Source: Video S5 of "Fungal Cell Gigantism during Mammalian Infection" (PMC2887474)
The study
The authors study cells of the encapsulated fungal pathogen Cryptococcus neoformans of different sizes, grown in culture or recovered from the lungs of infected mice, and test how they differ in structure, growth and interaction with host cells.

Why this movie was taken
It is one of the live-imaging films of RAW264.7 mouse macrophage-like cells with regular-sized yeast, for comparison with films using much larger fungal cells. The yeast are strain H99 (serotype A), grown overnight in Sabouraud medium and added at 1 macrophage to 2 yeast (regular yeast are typically 4-8 µm across). Single panel, greyscale transmitted light, no fluorescent marker; 20x objective, 37°C, 5% CO2. One picture every 5 min, shown at 5 pictures per second (1 s of video = 25 min); the file repeats frames, with about 150 distinct among 448. Field 100 µm wide; no clock or scale bar is visible in the frames supplied. Black arrows in the first frame are not explained.

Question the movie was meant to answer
How do the macrophage-like cells and the regular-sized yeast behave towards each other over time?

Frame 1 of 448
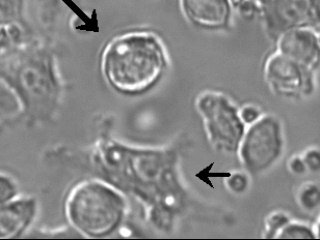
RAW264.7 macrophages share this dish with H99 yeast, at about two fungi per host cell. Macrophages explore by pushing out actin-driven protrusions. When receptors grip a particle, the membrane closes around it to form a phagosome, which normally acidifies and degrades its contents. The *C. neoformans* polysaccharide capsule hinders that grip when no antibody or complement coats the yeast. In other work, engulfed yeast often survive, bud inside the phagosome and sometimes leave their host alive. The film tests which of these outcomes follow when the fungus is small enough to swallow.

At the start, the macrophages are in mixed states. One arrowed cell is spread thin, with a visible nucleus, bright granules or vacuoles and concave edges held between attachment points. The other arrowed cell is rounded, about 20 µm across; it may be loosely attached or preparing to divide, though no chromosomes can be made out. The compact, refractile bodies of 6-7 µm are probably yeast. Several lie free, including a touching pair that could be mother and bud, and one sits wedged between two macrophages. That is contact, not proof of uptake. Transmitted light does not reveal the capsule, and a single frame cannot show whether the vesicle-like bodies inside macrophages are ingested yeast.

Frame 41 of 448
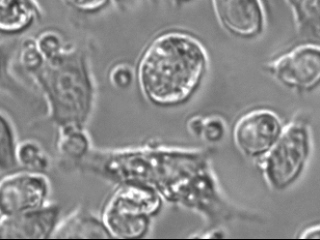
Over roughly an hour, the macrophages meet yeast often, and two encounters look like uptake, though no cup is seen to close. A budding yeast touches the tip of the spindle-shaped macrophage, shows only as bright bodies there one picture later, and by the next picture a ringed body lies inside that end. The yeast wedged between this cell and its round neighbour also leaves the cleft. The neighbour bulges over that site and later carries a sharp ringed inclusion at the same pole; a fainter ring was visible while the yeast was still outside, so identity is unproven. Another macrophage keeps yeast-like bodies at one end.

Free yeast carry buds, and one small bud appears to enlarge, so fungal growth continues. Their wandering is probably passive drift, as this fungus is non-motile.

The spread macrophage elongates into tapered tails, its straight edge probably held taut by actomyosin between adhesions. The arrowed rounded cell becomes oval and more granular without dividing. Below the spread cell, the smooth round macrophage, about 16 µm across, gives way within about 15 minutes to two cells of 10-12 µm that bleb and stay in contact. Division fits best, although a neighbour emerging from beneath the spread cell is possible.

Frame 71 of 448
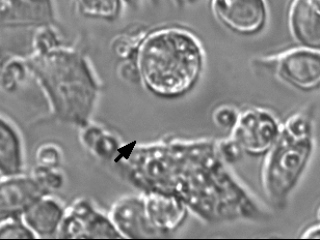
The macrophages are now gathering yeast at their surfaces, and uptake is probable though no cup is seen closing. The small round macrophage beside the spindle-shaped one is the best case: the budding pair that lay near it makes contact, its bodies stay attached to that flank, and later the cell holds several sharp, ringed inclusions with another yeast at its rim. One ringed, yeast-sized body also docks at the corner of the spread macrophage and remains there, wedged between the two hosts. The spindle cell gains a round body at one end and a ringed inclusion. Overlying yeast could look similar.

Contact often fails. A yeast touching the spread macrophage's flank is soon gone from it, and one meeting the large rounded macrophage disappears without a traceable fate; others later cluster against that cell.

The spread macrophage extends a broad lobe away from its tethered end, then fills out into a wide sheet, while bright vesicles, probably endosomes or macropinosomes, become scattered throughout. The unexplained new arrow points at its edge, near adherent yeast-like bodies. The two cells beneath it persist side by side, as sisters would.

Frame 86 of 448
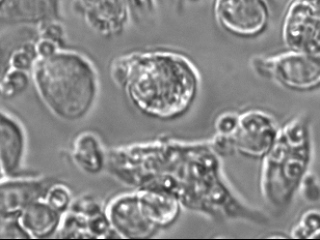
The macrophages are probing and catching yeast, but one encounter at the arrowed edge is fleeting and its outcome unclear. A budding pair appears at the spread macrophage's border, shifts across the gap to hang beneath the large rounded macrophage, then disappears. It could have drifted in, or the spread cell could have expelled it and its neighbour taken it up. No matching inclusion is clearly lost from the first cell or gained by the second, so neither expulsion nor transfer is shown.

The rounded macrophage keeps a firmer hold on the yeast at its flank. Its outline now runs around them like a lobe, probably actin-driven membrane starting to enclose them. The spindle cell shows a third ringed inclusion, which strengthens the case for uptake.

The angular macrophage beside these cells loses its corners and tail within about 10 minutes and becomes a smooth oval, still bearing yeast at one end. Adhesion release with cortical contraction probably drives this; mitotic rounding is possible.

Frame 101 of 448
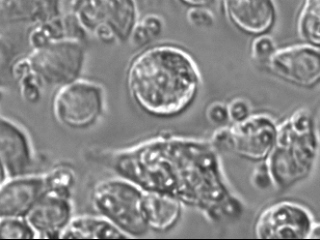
A macrophage divides here while still holding yeast, so carrying the fungus did not block its cell cycle. The smooth oval cell noted earlier becomes, within one 5-minute picture interval, two rounded daughters joined at a narrow waist, as expected when an actomyosin ring contracts. This supports mitotic rounding over simple loss of adhesion. The daughters then part: one becomes flatter and angular, probably re-spreading, while the other stays mostly round. The attached yeast remain beside the first daughter and none is visible on its sister, so the visible fungal load is shared unequally.

The large rounded macrophage loses its yeast-bearing lobe and becomes circular. It may have drawn the yeast in or let them go; its granular interior hides the answer. Another yeast reaches its lower edge, then disappears.

The spread macrophage probably covers the yeast-bearing body at its tethered tip: within one picture a blunt, granular lobe of the cell occupies that place. The tip then draws back toward the centre, leaving a thin retraction tail and no free body there. Uptake is possible, but release in between cannot be excluded. At its opposite tip, an arriving yeast makes contact and stays, suggesting adhesion, with engulfment unproven.

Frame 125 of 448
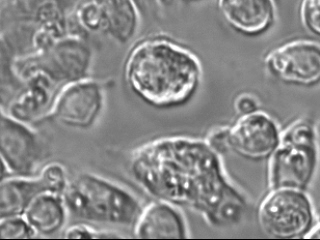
The macrophages' grip on yeast varies widely over these roughly 40 minutes. A budding pair skirts the large rounded macrophage and is lost within minutes. A single yeast then leaves its neighbour, sits against that macrophage's lower flank for perhaps 20 minutes and vanishes; with no new inclusion discernible, detachment is as plausible as uptake. Its former neighbour stays on the small round macrophage throughout, so adhesion alone does not ensure prompt engulfment, possibly because the capsule masks ligands.

Elsewhere, enclosure looks likelier. The spread macrophage's tip now surrounds a sharp ringed body where a yeast had adhered, and a macrophage at the lower left holds another in a lobe continuous with its outline, though overlying yeast remain possible.

The rounder daughter of the earlier division re-spreads, sending thin processes out, one toward the yeast cluster beside its sister. The two lobes beneath the spread macrophage part into an elongated cell and a round one, ruling out blebbing and favouring two separate cells, perhaps sisters.

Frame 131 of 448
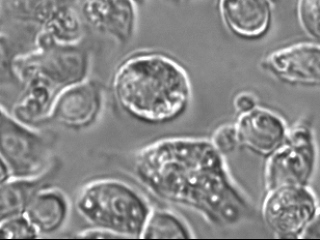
The macrophages' hold on yeast stays unstable over these roughly 10 minutes. The lower-left macrophage loses the lobe containing a ringed body within one picture interval, so my earlier reading of likely enclosure is weaker. The yeast could have been only loosely cupped and come free, or passed out of view among the touching cells. The elongated macrophage beside it pulls its edges in and becomes a smooth oval, and a ringed structure then shows near its centre. That could be a nucleus with its nucleolus or an inclusion, so transfer is not shown.

By contrast, the spread macrophage keeps the ringed body at its tip, which favours stable adhesion or enclosure, and the yeast on the small round macrophage remains attached without being engulfed.

The newer daughter withdraws its outward process and rounds somewhat, so its re-spreading is not steady. The large granular macrophage shifts a few micrometres while staying round, probably because it is weakly anchored, and its vesicles rearrange without any identifiable yeast.

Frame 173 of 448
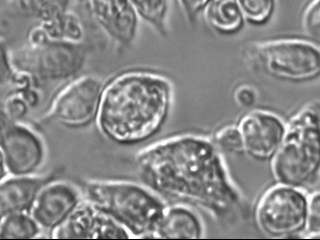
The macrophages lose hold of yeast over these roughly 70 minutes, and no engulfment is completed in view. The small round macrophage parts from the yeast it had held so long: a clear gap opens between them late in the interval, with the fungus intact and hardly moved. Weak receptor binding through the capsule could explain this long contact without uptake. At the spread macrophage's tip the ring around the attached body fades after about half an hour, leaving a bright granule inside the cell margin. Ingestion, a focus change or loss of the yeast would all fit.

Near the lower edge a ringed, yeast-sized body rests against the elongated granular macrophage for about 10 minutes. It becomes an irregular bright cluster and is gone as a second, very granular macrophage moves in, so either cell could have taken it, though entry is not seen.

Near the upper edge, one macrophage becomes two smaller, touching round cells within one picture, probably by division. One contains a ringed structure that was already present in the mother, possibly an ingested yeast passed to one daughter.

The large granular macrophage shifts against its tailed neighbour and becomes angular, suggesting new adhesion. A flat macrophage at the left draws in and rounds.

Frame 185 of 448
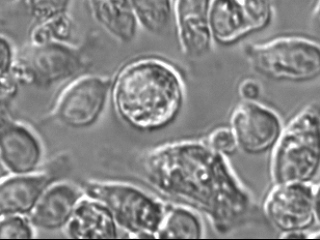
The small round macrophage regains contact with the yeast it had just left, so the earlier separation was not final. Over about 20 minutes the yeast shifts only slightly. The macrophage moves and bulges toward it, ending with a blunt point at or against the fungus, probably an actin-driven protrusion. No cup forms around the yeast. Chemotaxis is possible, but random probing would look the same. The oval macrophage on the yeast's other side meanwhile extends a thin ruffled edge.

The small body wedged between this cell and the spread macrophage blurs into a bridge, then reappears as a sharp, ringed sphere pressed to both. It sits at the same junction where a yeast docked about three hours earlier, so it is probably that fungus, perhaps under a thin membrane that makes its outline change. A macrophage lobe is not excluded.

The large granular macrophage draws away from its tailed neighbour and becomes circular again, weakening my suggestion of new adhesion. The paired cells at the upper edge flatten together late, consistent with daughters re-spreading after division. The ringed structure in one is no longer distinct, so ingestion there remains unproven.

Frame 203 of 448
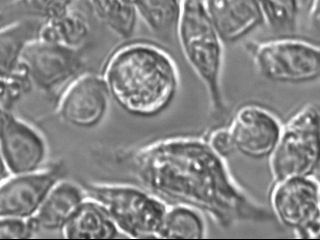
The yeast beside the small round macrophage is probably captured by the oval macrophage on its other side. That cell's thin process reaches the yeast while it still sits free. One picture later the yeast is gone, and the process has become a lobe holding small bright bodies, which then draw back into the cell's end, where a bright spot remains visible. This fits uptake by a reaching protrusion, although cup closure falls between pictures. The small round macrophage is the less likely host: the ringed mark near its upper margin was already there before the yeast left, as a membrane fold would be.

The macrophage at the upper edge spreads a thin, broad sheet into the gap, probably an actin-driven lamellipodium. Its granular body follows, and the front narrows to a point about 15 µm further on. Beside it, the paired sisters come to show a single smooth outline about 16 µm wide. One may have moved behind the other or out of view, and failed separation is also possible.

The body between the spread and small round macrophages again flattens into a bridge, then rounds, so a soft covering membrane or changing focus must alter its outline if it is a walled yeast.

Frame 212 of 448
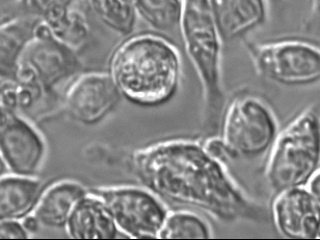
The upper-edge macrophage resumes its advance within these roughly 15 minutes. Its narrow tip first pushes out a faint rounded fan, then a broader, thin sheet reaching toward the spread macrophage. This is probably renewed actin-driven lamellipodium growth, with the granular cell body lagging behind.

The small round macrophage becomes taller and oval, and a gap opens between it and its granular neighbour, which draws up to a point. The sharp ringed mark at its upper margin loses definition over the first two pictures and then returns as a curved groove, which further favours a membrane fold or ruffle over an ingested yeast.

The small body between this cell and the spread macrophage changes from a sphere to a two-lobed form. A budding yeast whose smaller lobe comes into view would look like this, as would deformable macrophage membrane. In the lower-right macrophage, a ringed body becomes sharp. Similar rings were visible in that cell earlier, so this supports retained cargo or a vacuole more than a new uptake. The oval macrophage that probably took the last free yeast keeps bright spots at that end.

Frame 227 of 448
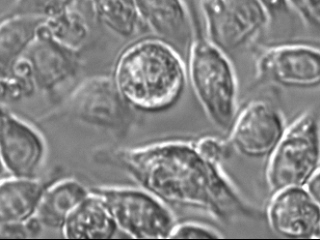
The upper-edge macrophage turns its probing into net migration over these roughly 25 minutes. Its thin front sheet stays ahead at first, while the granule-rich body travels about 15 µm into the space behind it. The rear then narrows to a strand and the front draws in to a point beside the small round macrophage. This is probably actin-driven protrusion followed by adhesion and rear contraction; no yeast is visible at the tip, so a fungal target is not shown.

The small round macrophage loses its groove within about one picture and keeps a smooth margin, as a transient membrane fold would. The body between it and the spread macrophage alternates again between round and two-lobed. Its long residence at one spot favours a held, budding yeast, with focus or a soft membrane cover changing its outline.

Beside the large granular macrophage, which stays round, a neighbour loses its bright rim and thins into a broad sheet, probably by spreading on new adhesions. Yeast-like bodies remain with the left-hand macrophages, but no new uptake can be followed.

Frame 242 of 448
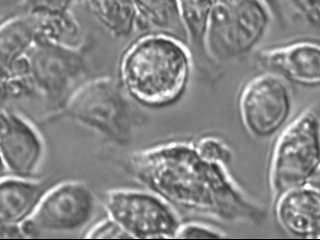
The upper-edge macrophage abandons its advance. Within about one picture its pointed front pulls back roughly 15 µm, and the cell body then withdraws toward the upper edge over the next few pictures. A reversal this fast probably means that front adhesions released and actomyosin tension drew the cell back along its rear strand. My earlier reading of net migration therefore described only a temporary excursion.

The small round macrophage also lets go of the body it shared with the spread macrophage, moving several micrometres away and becoming a smooth oval. The body stays on the spread cell, so its firmer attachment is there. It now keeps two lobes for about 20 minutes, which leaves an adherent budding yeast as plausible as a macrophage lobe.

At the lower left, a granular macrophage slips out of view and its oval neighbour widens into the space. The lower-right macrophage retains its ringed body, which modestly favours ingestion, but no new uptake is visible.

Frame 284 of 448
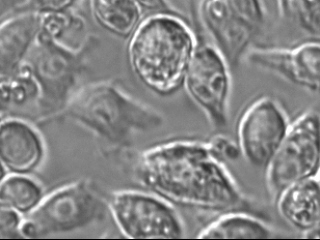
The upper-edge macrophage returns to the space it had abandoned, so its earlier retreat was a pause rather than the end of its migration. A front with a faint tip reappears within about 10 minutes, and the cell body follows over the next 10 or so. The cell then settles beside the large granular macrophage, loses its broad front and tapers to a point, probably after actin-driven protrusion and rear release. It carries rounded compartments up to about 4 µm across that persist for most of the hour; vacuoles or ingested yeast are both possible.

At the left margin, an angular macrophage rounds, forms a waist and becomes two touching round cells within roughly 25 minutes, so division continues in this infected culture. The yeast-like body wedged against the neighbouring macrophage stays put throughout. The macrophage above the new pair loses its corners and rounds up late in the interval.

The two-lobed body remains on the spread macrophage, though it shifts outward, and the small macrophage drifts on to touch its right-hand neighbour. The flat daughter of the earlier yeast-bearing division extends a thin sheet. No yeast entry is visible.

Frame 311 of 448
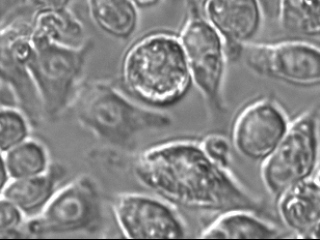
A macrophage at the left divides over these roughly 45 minutes. The cell that had just rounded pinches into a figure of eight and is two rounded daughters about one picture later, as a contracting actomyosin ring would produce. It lies above the pair formed about an hour earlier, so these are two separate divisions. No yeast is discernible on it.

A rounded, yeast-sized body appears at the flank of the upper-edge macrophage, shows a ring, and stays held between that cell and its tailed neighbour. This is probably a yeast gripped by one or both, though a membrane lobe is possible and no entry is seen.

The upper-edge macrophage itself rounds briefly, re-tapers, then draws its body back about 10 µm, leaving a thin tail where adhesions probably still hold, and later partly returns. Its compartments change from rounded to wedge-shaped and back, favouring soft vacuoles over rigid yeast, although refocusing could contribute.

The lower-right macrophage still carries its ringed body. The body on the spread macrophage remains attached while its shape fluctuates. Yeast-like bodies shift among the left-hand macrophages, without visible entry or escape.

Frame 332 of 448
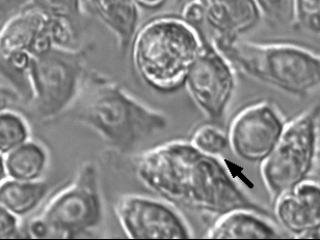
The spread macrophage's attached body moves outward over these roughly 35 minutes, going from half-embedded in the margin to a bulge about 9 µm wide that nearly touches the small round macrophage. A smooth rim now encloses two-lobed contents. A macrophage lobe carrying a budding yeast would fit, as would outward displacement of fungus. The new, unexplained arrow marks its junction with the cell, but the junction persists, so neither expulsion nor transfer is shown.

The upper-edge macrophage moves back into the open space by about 7 µm. Its rear strand disappears and its body broadens into a diamond, probably as rear adhesions release. A ringed, yeast-sized body enters near the upper edge and ends against the large granular macrophage. Adhesion is possible, but its origin and any uptake are unresolved.

The lower-right macrophage develops a deep cleft and its ringed body is no longer distinct, weakening my support for ingestion there. The lower-left macrophage extends a blunt process while a yeast-like body stays at its base.

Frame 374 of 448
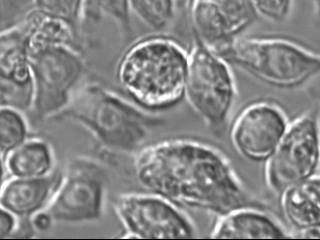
The spread macrophage probably draws its arrowed appendage into itself over these roughly 70 minutes, rather than releasing it. The body alternates between lying flush with the cell's edge and bulging out as a smooth-rimmed lobe with dark, ringed contents, separated from the cell by a sharp bright line. Within about 10 minutes near the end, that dividing line vanishes while the outer rim runs on into the cell's margin; the bulge then flattens and no free body is left nearby. Internalisation of a long-held yeast, or retraction of a lobe carrying one, fits best, and weakens my suggestion of outward displacement. Its contents cannot be followed further: the dark ringed structure just inside the cell was already there while the body was still outside. A change of focus or detachment between pictures remains possible.

The diamond-shaped macrophage twice reaches this body and backs off without taking it, so transfer is not shown. The large granular macrophage elongates, parts from that neighbour by a few micrometres, then rounds and regains contact, consistent with weak anchorage.

The ringed body near the upper edge vanishes early without traceable uptake, while yeast-like bodies at the left stay with their macrophages.

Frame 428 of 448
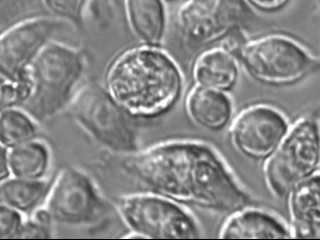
The large granular macrophage reaches out and probably engulfs a whole cluster. The mass of small ringed bodies had ridden for hours on the angular left-hand daughter, where yeast had gathered. The macrophage elongates to it, its flank opens around the mass, and over about 20 minutes the cluster shrinks to one ringed body at the cell's rim and then to nothing, as the cell rounds up. Drift out of view is not excluded, and the mass may include remains of dying cells as well as yeast.

The macrophage that had roamed between the upper edge and the open space now divides. Over about 45 minutes it draws in its tapered ends and becomes a sphere. Within the next 15 minutes it is two round daughters, which stay in contact and have not re-spread about half an hour later. Mitotic rounding followed by actomyosin-ring cleavage fits. The upper daughter keeps more visible compartments than its smoother sister, but none can be identified as yeast.

The spread macrophage advances a thin sheet toward its flat neighbour. Its dark ringed structure persists, about 6 by 8 µm with a bright granule at one edge, beside a paler nucleus-like oval, so a phagosome or vacuole is possible. Ringed yeast-like bodies remain among the left-hand macrophages.

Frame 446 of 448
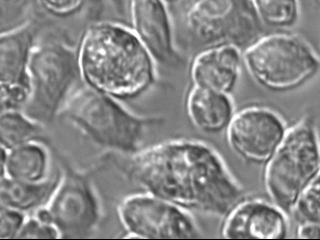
The large granular macrophage moves off over this last half hour. It creeps 3-5 µm per picture toward the left-hand cells, about 11 µm over 20 minutes, and becomes angular as its granules crowd away from the trailing side. Weak adhesion with cortical contraction probably explains this. Its move uncovers the flat daughter beneath, which shows a thin process.

The newest sister pair stays joined. The lower one stretches against the small round macrophage and then rounds again, while the body long held between the upper one and its tailed neighbour ends as a lobe on the upper cell's margin. Membrane or captured yeast could look like this.

At the lower edge, a macrophage reveals a bright round compartment about 10 µm across, perhaps a vacuole or a phagosome, with no entry seen. Yeast-like bodies still sit among the left-hand cells. Across the film, macrophages touch, hold and lose regular yeast while continuing to divide. Several yeast vanish into or under macrophages, so uptake is likely, but no cup closure and no expulsion is resolved.

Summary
RAW264.7 macrophages probe with actin-driven protrusions and engulf particles their receptors grip. The H99 capsule, not resolved here, is known to hinder that grip, but unopsonised H99 can still enter macrophages (PMC3931709). The film spans about 12.4 h at 5 min per picture.

During the first 3.5 h, the macrophages touched, gathered and lost yeast, and some free yeast carried buds. Ringed inclusions appeared in several macrophages, so uptake is probable, but no cup closed in view. One macrophage held a yeast at its surface for hours, parted from it near 4.8 h and regained contact by 5.2 h; at 5.3 h a neighbouring macrophage's process reached that yeast and probably took it in.

Macrophages kept dividing: probably near 0.4 h, then at about 2.6 h (beside its yeast), 4.2 h, 7.4 h, 8.3 h and 11.3 h. The last was a roaming cell that had repeatedly advanced and withdrawn from about 5.2 h. From about 1.7 h a yeast-sized body sat at the spread macrophage's corner; at 10.3 h it merged with the cell's outline. The large granular macrophage stayed mostly round and undivided, and at 11.3-11.7 h probably engulfed a cluster of ringed bodies. No lysis or complete expulsion was shown.

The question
The movie answers partly. Macrophages contact regular yeast readily, but holding is variable: some contacts last minutes, others hours (frames 86, 125 and 173-191). Internalisation is likely in several cases (frames 20-26, 188-191, 365-371 and 407-419), though overlying yeast, vacuoles and nuclei can look similar. Macrophages remain motile and divide, at least once while bearing yeast (frame 92; other divisions at frames 152, 263, 296 and 407). Early budding shows that the fungus can grow alongside them (frame 41). No intracellular replication, killing, expulsion or transfer is demonstrated. In a companion film, macrophages press against a giant fungal cell about 25 µm across without enclosing it in the frames examined, so size probably limits uptake.

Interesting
1. The large granular macrophage stayed about 20 µm wide, weakly anchored and undivided for about 12 h while neighbours divided, yet late in the film it reached out to a cluster and probably ate it. It could be polyploid, arrested, stressed or heavily loaded. The behaviour is clear; the cause is a guess. DNA and viability dyes, with fluorescent yeast, would separate these.

2. At the division near 2.6 h, visible yeast stayed beside one daughter (frames 92-101). In other macrophage-like cells, ingested H99 was passed to only one daughter in 29% of divisions, against 16% expected by chance (PMC2535564). I am moderately sure of the asymmetry here, but not that the yeast were internal. Labelled yeast with an outside-only stain, followed through many divisions, would test it.

3. Free yeast seen on the right in frame 1 are largely absent from open spaces in frame 446, with no fungal overgrowth despite early budding. Uptake, slow growth or drift could explain this; I am fairly sure of the scarcity in this small field, but not of its cause. Wider-field counts with fluorescent H99, with and without macrophages, would distinguish these.

